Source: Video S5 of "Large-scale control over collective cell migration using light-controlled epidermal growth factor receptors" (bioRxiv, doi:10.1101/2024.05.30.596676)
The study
The authors express OptoEGFR, a blue-light-activated EGF receptor, in cultured epithelial cell lines, apply light to whole tissues or parts of them, and examine how the cells move. OptoEGFR joins a membrane-targeting tag, FusionRed, a light-clustering module (FUS N-terminus and Cry2) and the intracellular part of EGFR.

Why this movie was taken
It compares unconfined tissues with and without light over the whole tissue, so that no light-dark boundary falls within the tissue. Human RPE-1 retinal pigment epithelial cells expressing OptoEGFR were grown to confluence in circular stencils (nominally 2 mm across) in serum-free medium at imaging, and the stencil was then removed. Left panel: control, no stimulation light. Right panel: global 450 nm illumination (default 5 s per min). Greyscale is probably FusionRed, which marks OptoEGFR; the caption does not state the channel. 10x objective, one image every 10 min; printed clock hh:mm after stimulation, 00:00 to 23:50. Scale bar 500 µm.

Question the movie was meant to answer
Does global illumination affect how the tissue behaves after release from confinement, at its edge and in its interior?

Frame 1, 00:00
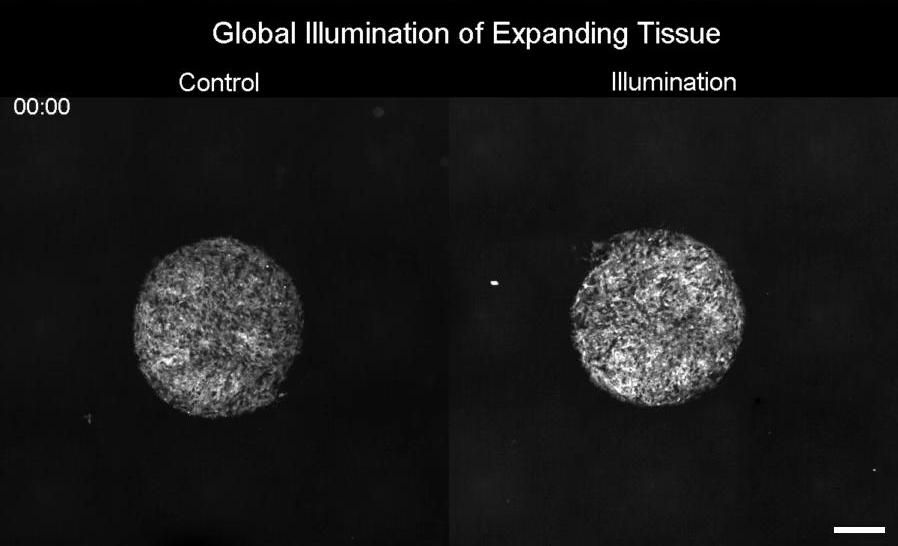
Two confluent sheets of RPE-1 cells have just lost the stencil wall that held them, and neither has yet spread. Each is still a compact disc about 1.7 mm across with a sharp, nearly circular rim. A few cells or fragments already lie outside one stretch of the illuminated sheet's rim, probably leakage under the stencil or disturbance at its removal.

The probable FusionRed signal shows OptoEGFR throughout both sheets, in a mottled, streaky texture that fits densely packed, elongated cells expressing varying amounts. The sheet to be illuminated looks brighter, but at time zero this more likely reflects expression, density or display scaling than a response.

In other migrating sheets, a free edge is itself a directional cue: rim cells lose neighbours on one side, extend lamellipodia outward and crawl, while followers move into the space behind them. Without serum, ligand-driven EGFR signalling should be low. Blue light should cluster Cry2 and FUS, bringing EGFR kinase domains together so they phosphorylate one another and signal to Ras–Erk and PI3K, which promote protrusion and motility.

Global light stimulates every cell without a light-dark boundary, so the free edge remains the main tissue-scale asymmetry. The test is whether uniform receptor activity speeds outward spreading, stirs the interior, or both.

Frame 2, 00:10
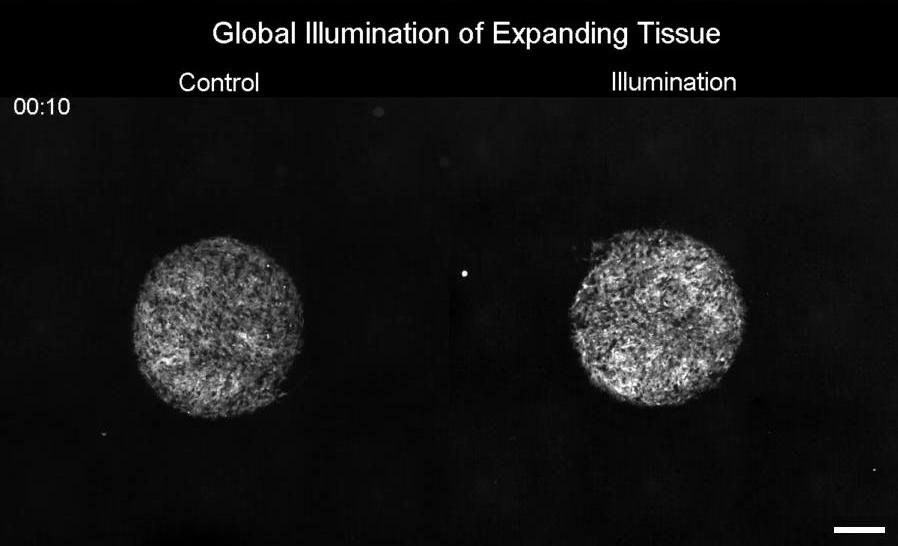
Neither sheet has measurably spread in the first ten minutes. Both rims keep their outline, and the mottled OptoEGFR pattern inside each disc is nearly the same, so most cells have stayed in place beside the same neighbours. The few cells or fragments outside the illuminated sheet's rim also remain about where they were.

This stillness does not mean the receptor is silent. In other cells, Cry2 clusters within seconds to minutes of blue light and receptor activation reaches Erk within several minutes, so signalling has probably begun in the illuminated sheet. Clusters that small cannot be resolved here. Turning the signal into movement takes longer: cells must build protrusions, form new adhesions and pull against their neighbours. Even a cell crawling at a few tens of micrometres per hour would cover less than about 10 µm in this interval, roughly one pixel, so an early difference between the sheets could be missed.

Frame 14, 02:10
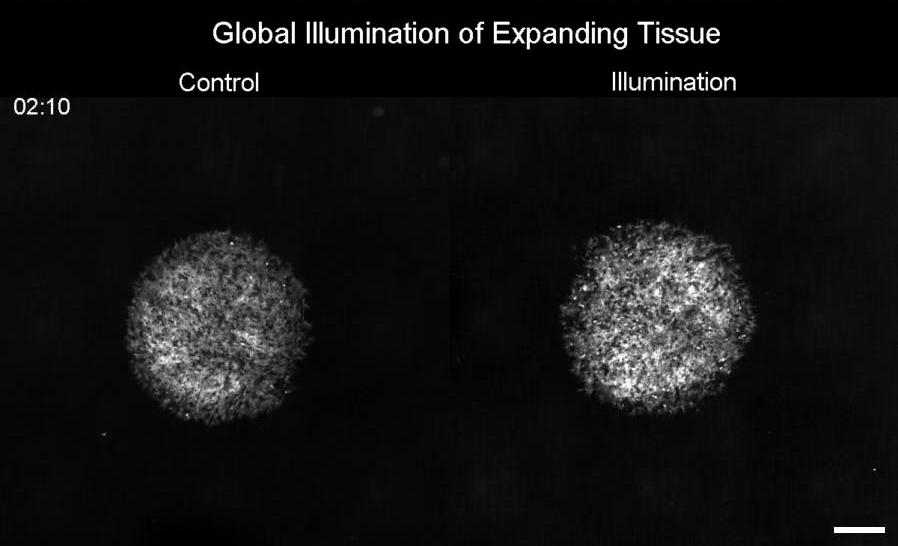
Both sheets have begun to spread, so the free edge alone is enough to recruit rim cells outward. The control's rim has advanced about 50 µm all round in two hours, and the illuminated rim about 70 µm, a modest lead from one pair of tissues. Two hours is too short for division to supply this, so cells are probably crawling and spreading into the open space.

In both sheets the smooth rim has become ragged, with small projections that fit cells elongating outward. The illuminated edge was already roughening by 00:30–00:50 and has nearly absorbed the outlying cells.

Only cells near the rim are on the move. Directed outward drift is confined to roughly the outer 150–200 µm of either sheet, and farther in there is no net flow. The interiors change alike: in both, individual cells shift or change shape so that the fine texture is partly redrawn, while the broad bright patches stay where they were. Light has so far not visibly mobilised the interior. That is expected if recruitment must pass inward from the edge: in other epithelial monolayers, motility starts at the leading edge and spreads backward as a wave (PMC7235313).

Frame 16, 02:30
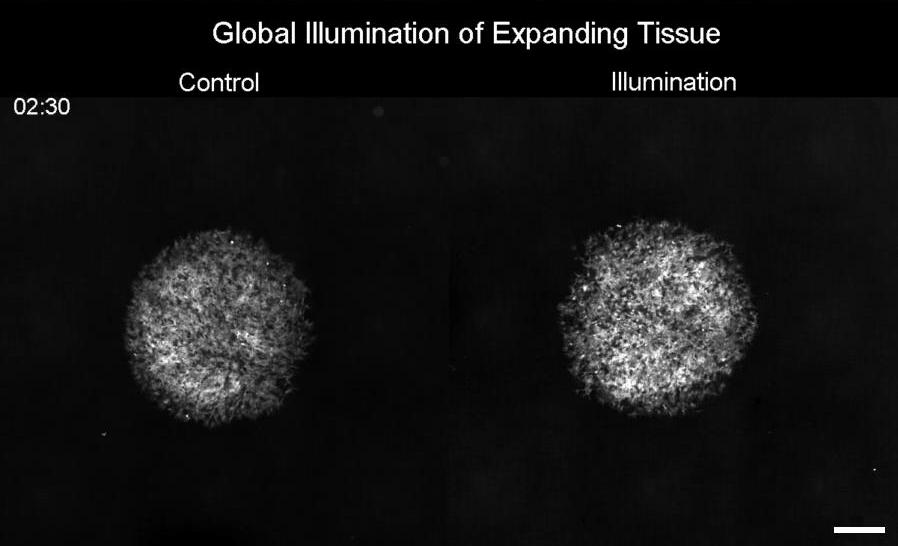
Both sheets keep creeping outward, but 20 minutes adds only about 10–20 µm at most places on either rim. That is too little to show whether the illuminated edge is moving faster; its small earlier lead persists. Rim cells in both sheets still form small outward points, consistent with individual cells reaching and crawling into open space while staying attached to the sheet.

The outer 200–250 µm of both sheets is now dimmer and more open-textured than the interior, probably because edge cells are flattening and pulling apart slightly, which spreads membrane-bound OptoEGFR over more area. This thinning follows the free edge and is similar with or without light.

Inside both sheets, the broad bright patches stay put. The fine grain changes slightly more under light over these 20 minutes, too small a difference to carry weight. Interior cells are therefore probably changing shape or jostling locally without long-range flow, although receptor redistribution within cells could contribute.

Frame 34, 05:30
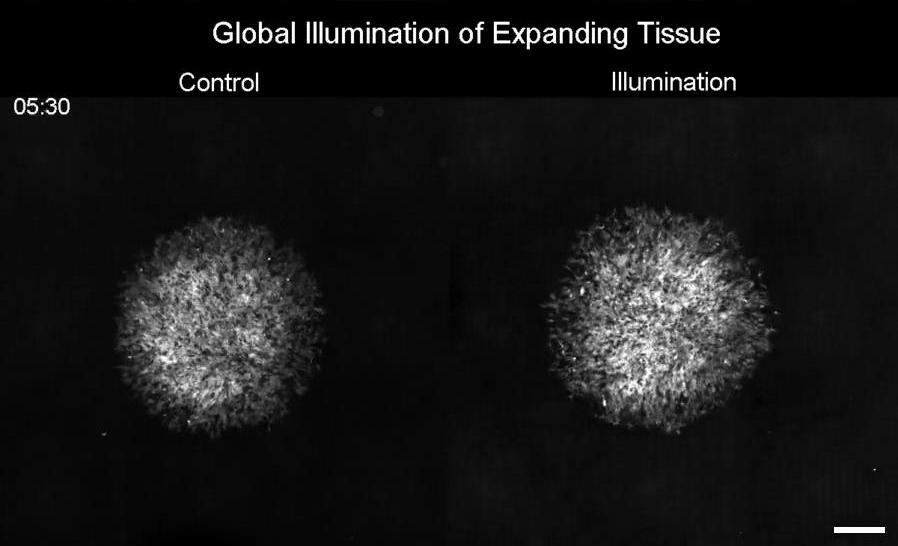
The light-activated sheet is now clearly spreading faster. Over three hours its rim advances about 125 µm, against about 95 µm in the control, or roughly 42 versus 32 µm/h, in this one pair. Both advance steadily, and the illuminated lead has grown to about 50 µm, so it comes from sustained faster crawling rather than an initial burst.

Under light, movement also reaches slightly deeper. Outward drift above 10 µm/h begins about 600–650 µm from the illuminated sheet's centre but about 700–750 µm from the control's, while the middle of both sheets still has no net flow. Radial streaks appear in the moving band, and the fringe behind both rims has grown dimmer and more open. Cells several rows back have probably elongated outward, following as leaders free space and pull on them. Uniform receptor activity carries no direction, so it probably raises motility while the free edge orients it.

The illuminated sheet's broad bright patches, stable until 02:30, are starting to blur together, more than in the control. With no net flow at the centre, this points to local rearrangement there, although receptor redistribution could still contribute.

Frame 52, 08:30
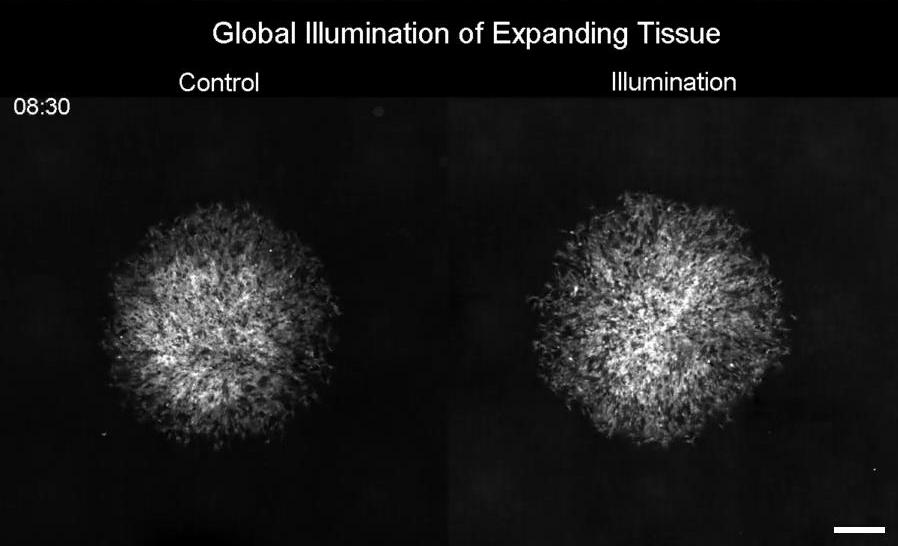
Outward movement is working its way into the illuminated sheet, whereas in the control it remains near the edge. Under light, cells drift outward faster than 10 µm/h from about 500–550 µm from the centre, deeper than before. In the control such motion still starts only about 700–750 µm out, and cells farther in move slowly. The illuminated sheet's radial streaks reach almost to the middle, so recruitment has probably passed from row to row as moving cells open space and pull on those behind. Control cells also align radially in their outer part, but their centre stays more mottled.

From about 07:00, a bright, narrow seam sharpens across the illuminated sheet's centre and persists, with streaks fanning away on both sides. Cells on one flank drift away at several micrometres per hour and those on the other drift slowly the opposite way, leaving nearly still tissue close to the seam. It is therefore probably a divide between cells heading for opposite edges, a strip not yet thinned. Locally higher OptoEGFR could add to its brightness, but inward crowding is unlikely because no inward flow feeds it.

At the rim, the illuminated sheet gains about 123 µm and the control about 115 µm. The control has sped up, so the lead widens only slightly, to about 60 µm.

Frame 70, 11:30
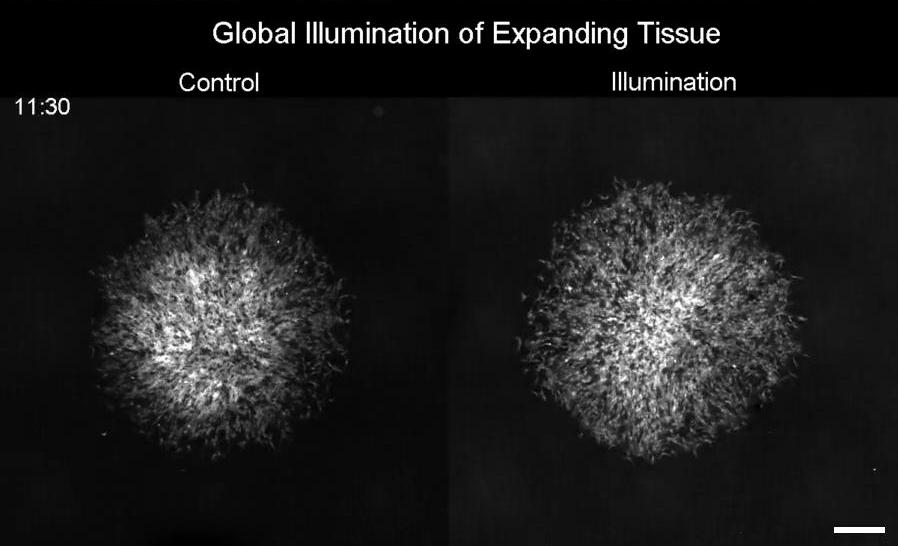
The light-activated sheet is again pulling ahead, and its outward flow has moved deeper. Its rim advances about 120–125 µm in three hours against about 100 µm in the control, so its lead grows to roughly 85 µm. The control is slowing while the illuminated rim holds its pace. Sustained receptor activity may therefore keep edge crawling going, but this movie does not measure signalling.

The interiors differ more. Illuminated cells now move outward at 10 µm/h or more from about 400–450 µm from the centre, and at about 30 µm/h halfway along the rest of the radius. Control cells at the same depths drift at only about 4–11 µm/h, and their bright central patches remain recognisable.

Rim cells now reach out as thin, separate spindles, and a few, more clearly around the illuminated sheet, appear detached. This fits RPE-1 cells, whose junctions are fairly weak.

The illuminated sheet's central seam breaks up from about 10:00 and blurs into a broad bright centre by 11:30. Cells on its two flanks still drift apart, now faster, so the divide in movement persists while the bright strip itself is probably being drawn out.

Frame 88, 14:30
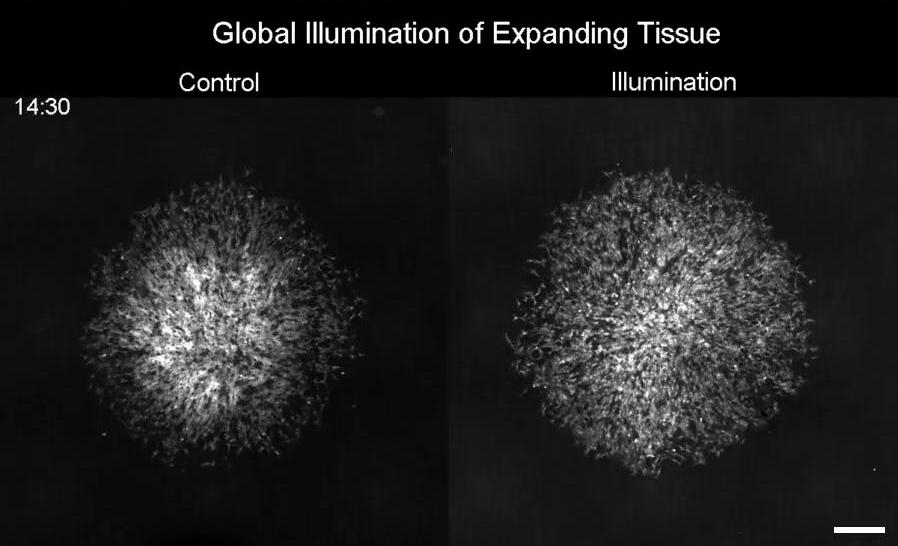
The light-activated sheet keeps extending its lead: its rim advances about 117 µm in three hours and the control about 90 µm, opening a gap of roughly 115 µm. The effect of uniform EGFR activation at the edge is therefore not only an early head start, at least in this pair.

Outward flow has now reached close to the illuminated sheet's middle. Cells 250 µm from the centre drift outward at over 10 µm/h and those 500 µm out at about 25 µm/h, while control cells at those depths move at about 2–5 µm/h. The illuminated sheet's bright centre fades and breaks up, while fine radial streaks persist. Its cells are probably being carried out of the middle, thinning it. Receptor loss or bleaching is a less likely main cause, because OptoEGFR signal summed over the whole sheet still rises slightly. Control cells align radially toward the edge too, but their bright central patches barely move.

At both rims, some cells no longer form straight outward spindles. Several, most clearly along the illuminated edge, curve sideways or border small dark gaps. Having loosened from their neighbours, they are probably less constrained to point outward.

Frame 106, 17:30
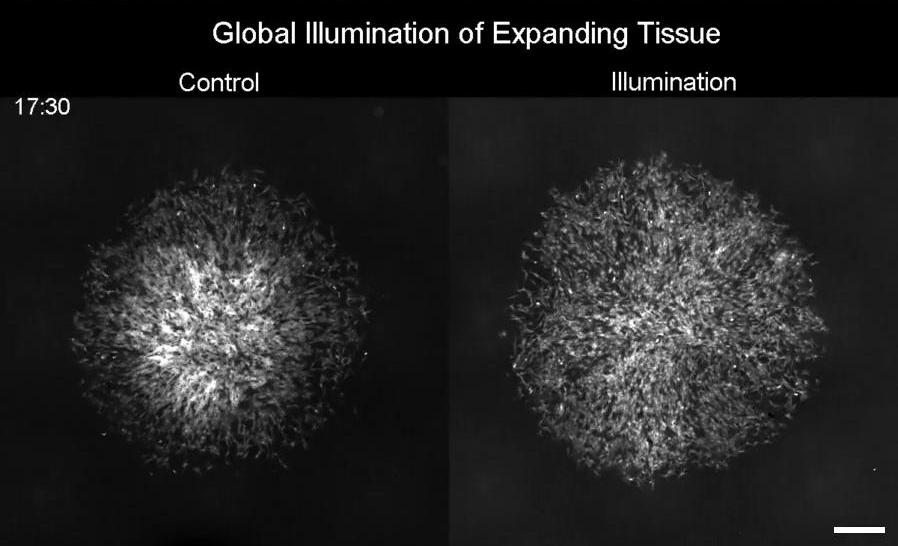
The light-activated sheet is still outspreading the control, although both rims are slowing gradually. Over three hours the illuminated rim gains about 98 µm on average, though only about half that along one flank, while the control gains about 80 µm. The lead reaches roughly 130 µm. Rim cells are probably less crowded and less pushed or guided by neighbours, which could slow net advance even if each cell keeps crawling.

Nearly the whole illuminated sheet now streams outward: even cells within 200 µm of the centre drift at about 7–9 µm/h, and those beyond 500 µm at 25–30 µm/h. Its bright centre has dimmed further and broken into short, fine streaks that still fan outward, so the tissue is probably thinning as cells leave the middle. The sheet's summed OptoEGFR signal has not fallen, so bleaching or receptor loss is unlikely to be the main reason.

The control does the reverse. Its moving zone has shrunk toward the rim, with drift above 10 µm/h only beyond about 900 µm, leaving a nearly stationary bright, patchy core inside a dim fringe. That contrast fits light-driven EGFR activity mobilising the interior, where control cells largely keep their neighbours.

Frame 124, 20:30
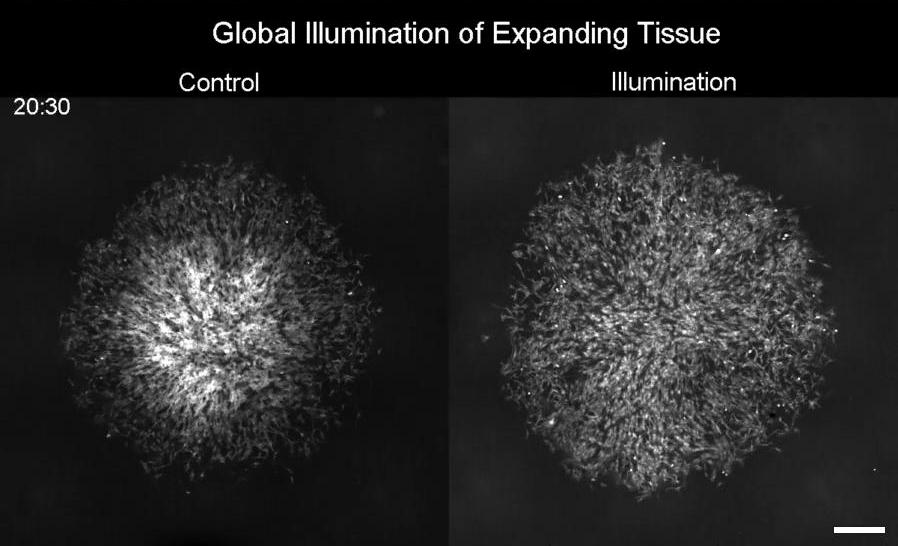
The light-activated sheet continues to draw ahead. Its rim gains about 98 µm in three hours, as fast as in the previous three, while the control gains about 70–75 µm, so the lead is now about 150 µm. Both edges are slower than in the first half of the experiment, more so without light.

The interiors remain the clearer contrast. Light-activated cells are nearly even in OptoEGFR brightness from centre to rim and are increasingly visible as separate spindles, fanning outward in the interior but curving in many directions near the edge. Cells throughout that sheet, except at its very centre, still drift outward at about 10–28 µm/h, so the tissue is probably still thinning. The control's core is becoming more static rather than loosening: within 600 µm of its centre cells drift at 4 µm/h or less, and its patches hold their places. That core is brighter than at release although no cells flow into it, so OptoEGFR per cell, cell number or thickness has probably increased there.

Bright, compact spots have become more numerous since about 14:00 and are about twice as common in the illuminated sheet. Many last well under two hours, and a few elongate or pair before fading, as dividing cells would; others persist for hours, more like dead cells or debris. Division may contribute to expansion, but its share is unknown.

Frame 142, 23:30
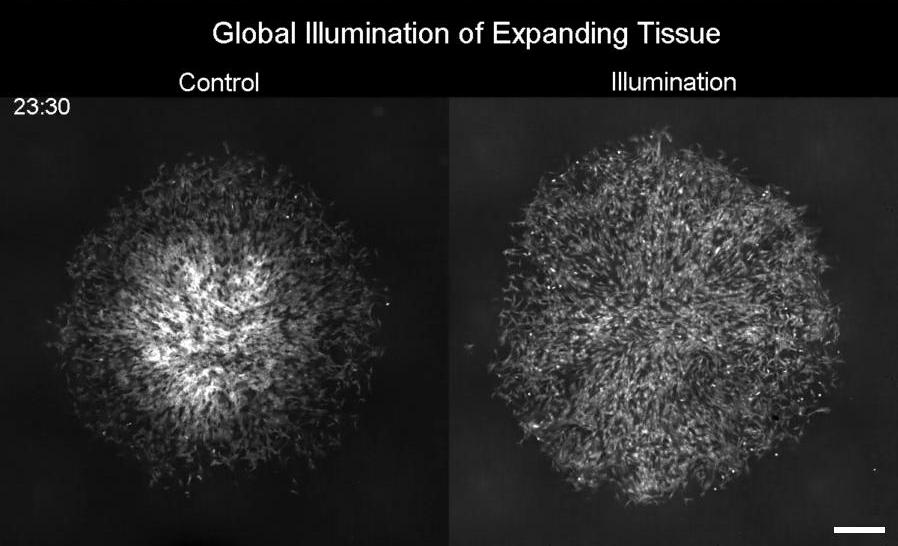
Both sheets are still expanding, now at closer rates: over three hours the illuminated rim gains about 86 µm and the control about 78 µm, on all sides. The illuminated sheet's lead is therefore nearly steady at about 150–160 µm. Since release, its rim has advanced about 0.86 mm and the control's about 0.7 mm, enlarging their areas nearly fourfold and about threefold. Outward crawling and thinning probably supplied much of this, with division possibly contributing.

The illuminated interior is still flowing but has slowed: cells between about 500 and 1,000 µm from the centre drift at roughly 18–21 µm/h, down from 21–25 µm/h in the previous three hours. They remain evenly spread spindles, radially aligned inside and curving around small gaps near the edge. Control cells within 700 µm of the centre move at no more than about 4 µm/h, so its bright core stays in place.

In this one pair, uniform EGFR activation hastened edge advance through most of the day and, more strikingly, set the interior moving outward, while the free edge set direction. Because OptoEGFR signal summed over the illuminated sheet has roughly doubled since release, thinning explains its faded centre better than bleaching. Starting differences between the sheets cannot be excluded.

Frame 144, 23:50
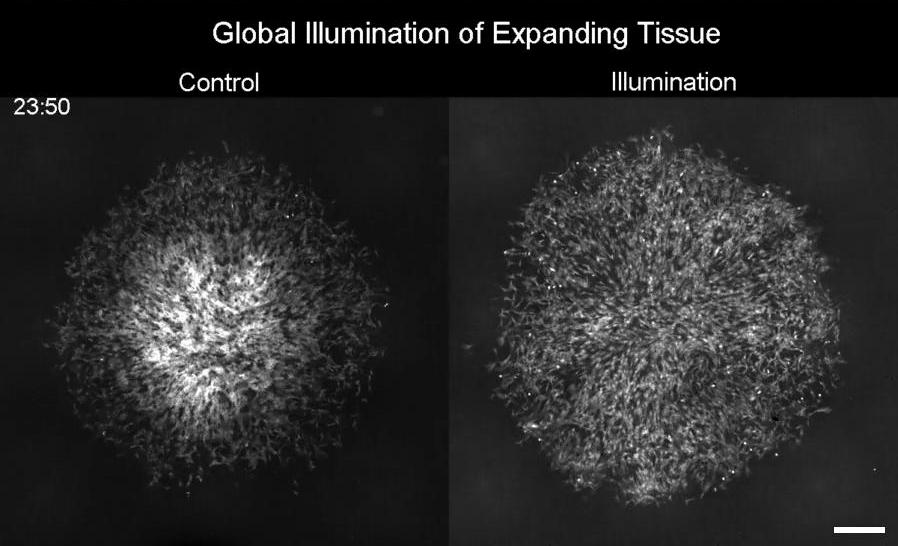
Neither sheet visibly changes its spread or organisation in these last 20 minutes. At their recent pace the rims would gain only about 10 µm, so the nearly unchanged outlines do not mean that migration has stopped. Individual spindle cells shift slightly, more inside the illuminated sheet than in the control's bright core, whose fine pattern is almost unchanged. The control's stationary core and the illuminated sheet's even, radially aligned interior persist.

In the illuminated sheet's outer half, a few groups of cells curve around common centres and hold that arrangement throughout. In other cultures, elongated cells align with their neighbours and form such whorls where alignments conflict, so these are probably local packing patterns rather than responses to light. Several bright spots along the same edge also stay put, which fits rounded cells or debris but is too brief to identify division or death.

The movie therefore ends with the same contrast: with light, an edge lead of about 150–160 µm built up over most of the day and an interior that flowed outward; without it, an advancing fringe around a core that stayed in place, in one pair.

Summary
Removing the stencil gave two RPE-1 sheets a free edge, and both expanded. In other epithelial monolayers, motility starts at the leading edge and spreads backward (PMC7235313). Blue light should cluster OptoEGFR and promote motility without adding direction. Neither sheet measurably spread in the first ten minutes; by 02:10 the control rim had advanced about 50 µm and the illuminated rim about 70 µm, with only the outer 150–200 µm moving. From 02:30 to 05:30 the rims advanced at about 42 (illuminated) and 32 µm/h. The illuminated lead grew from about 20 µm at 02:10 to 50 at 05:30, 85 at 11:30, 130 at 17:30 and 150–160 by 20:30–23:30, as both edges slowed, the control sooner. Under light, outward flow penetrated inward, reaching about 500–550 µm from the centre during 05:30–08:30 and 250 µm during 11:30–14:30; a bright seam from about 07:00 marked where flows parted, then blurred from 10:00. In the control the moving zone retreated toward the rim. By 17:30 OptoEGFR signal was nearly even across the illuminated sheet, while the control kept a bright, almost motionless core within a dim fringe. By 23:50 the rims had advanced about 0.87 mm (illuminated) and 0.7 mm (control), enlarging area nearly fourfold and about threefold. Crawling, thinning and possibly division supplied this; their shares are unknown.

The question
Yes, for this pair, at both edge and interior. At the edge, the illuminated sheet advanced about 20% farther, its lead widening through most of the movie (compare 02:10, 11:30, 17:30 and 23:30); the free edge directed expansion in both. The interior differs more. During 11:30–14:30, cells about 500 µm from the centre drifted outward at roughly 25 µm/h with light but about 5 without, and the control's interior patches stayed recognisable to the end. This fits EGFR activity letting edge-directed movement recruit cells deep in the sheet. Velocities describe groups of cells, so neighbour exchange was not measured. One pair, with different starting brightness, cannot separate light from tissue-to-tissue variation; replicates are needed, with an illuminated kinase-dead OptoEGFR control.

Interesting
1. OptoEGFR signal summed over each sheet roughly doubles, yet the illuminated centre, after brightening until about 08:30, fades to below its starting level while the control's core ends about 1.8 times brighter. Steady debris brightness argues against display scaling, and the rising total argues against bleaching as the main cause. Outward flow probably dilutes the illuminated centre, while receptor, cells or thickness accumulate in the control core without inward flow. Confidence is moderate. Test with nuclear counts and receptor blots.

2. The moving zone travels inward with light but retreats toward the rim without it. Active EGFR may help pulling or activation pass from row to row, or simply make each interior cell more motile once space opens. The divergence is clear, its cause uncertain. Test by starting or stopping light midway, and by illuminating only the rim or only the core, with traction and Erk reporters.

3. Bright, compact spots become about twice as common in the illuminated sheet after about 14:00. Many last under two hours and a few seem to elongate or pair, so light may increase division, but rounding, death and easier detection in thinner tissue remain possible. Confidence is low. Test with a nuclear marker and a death dye.

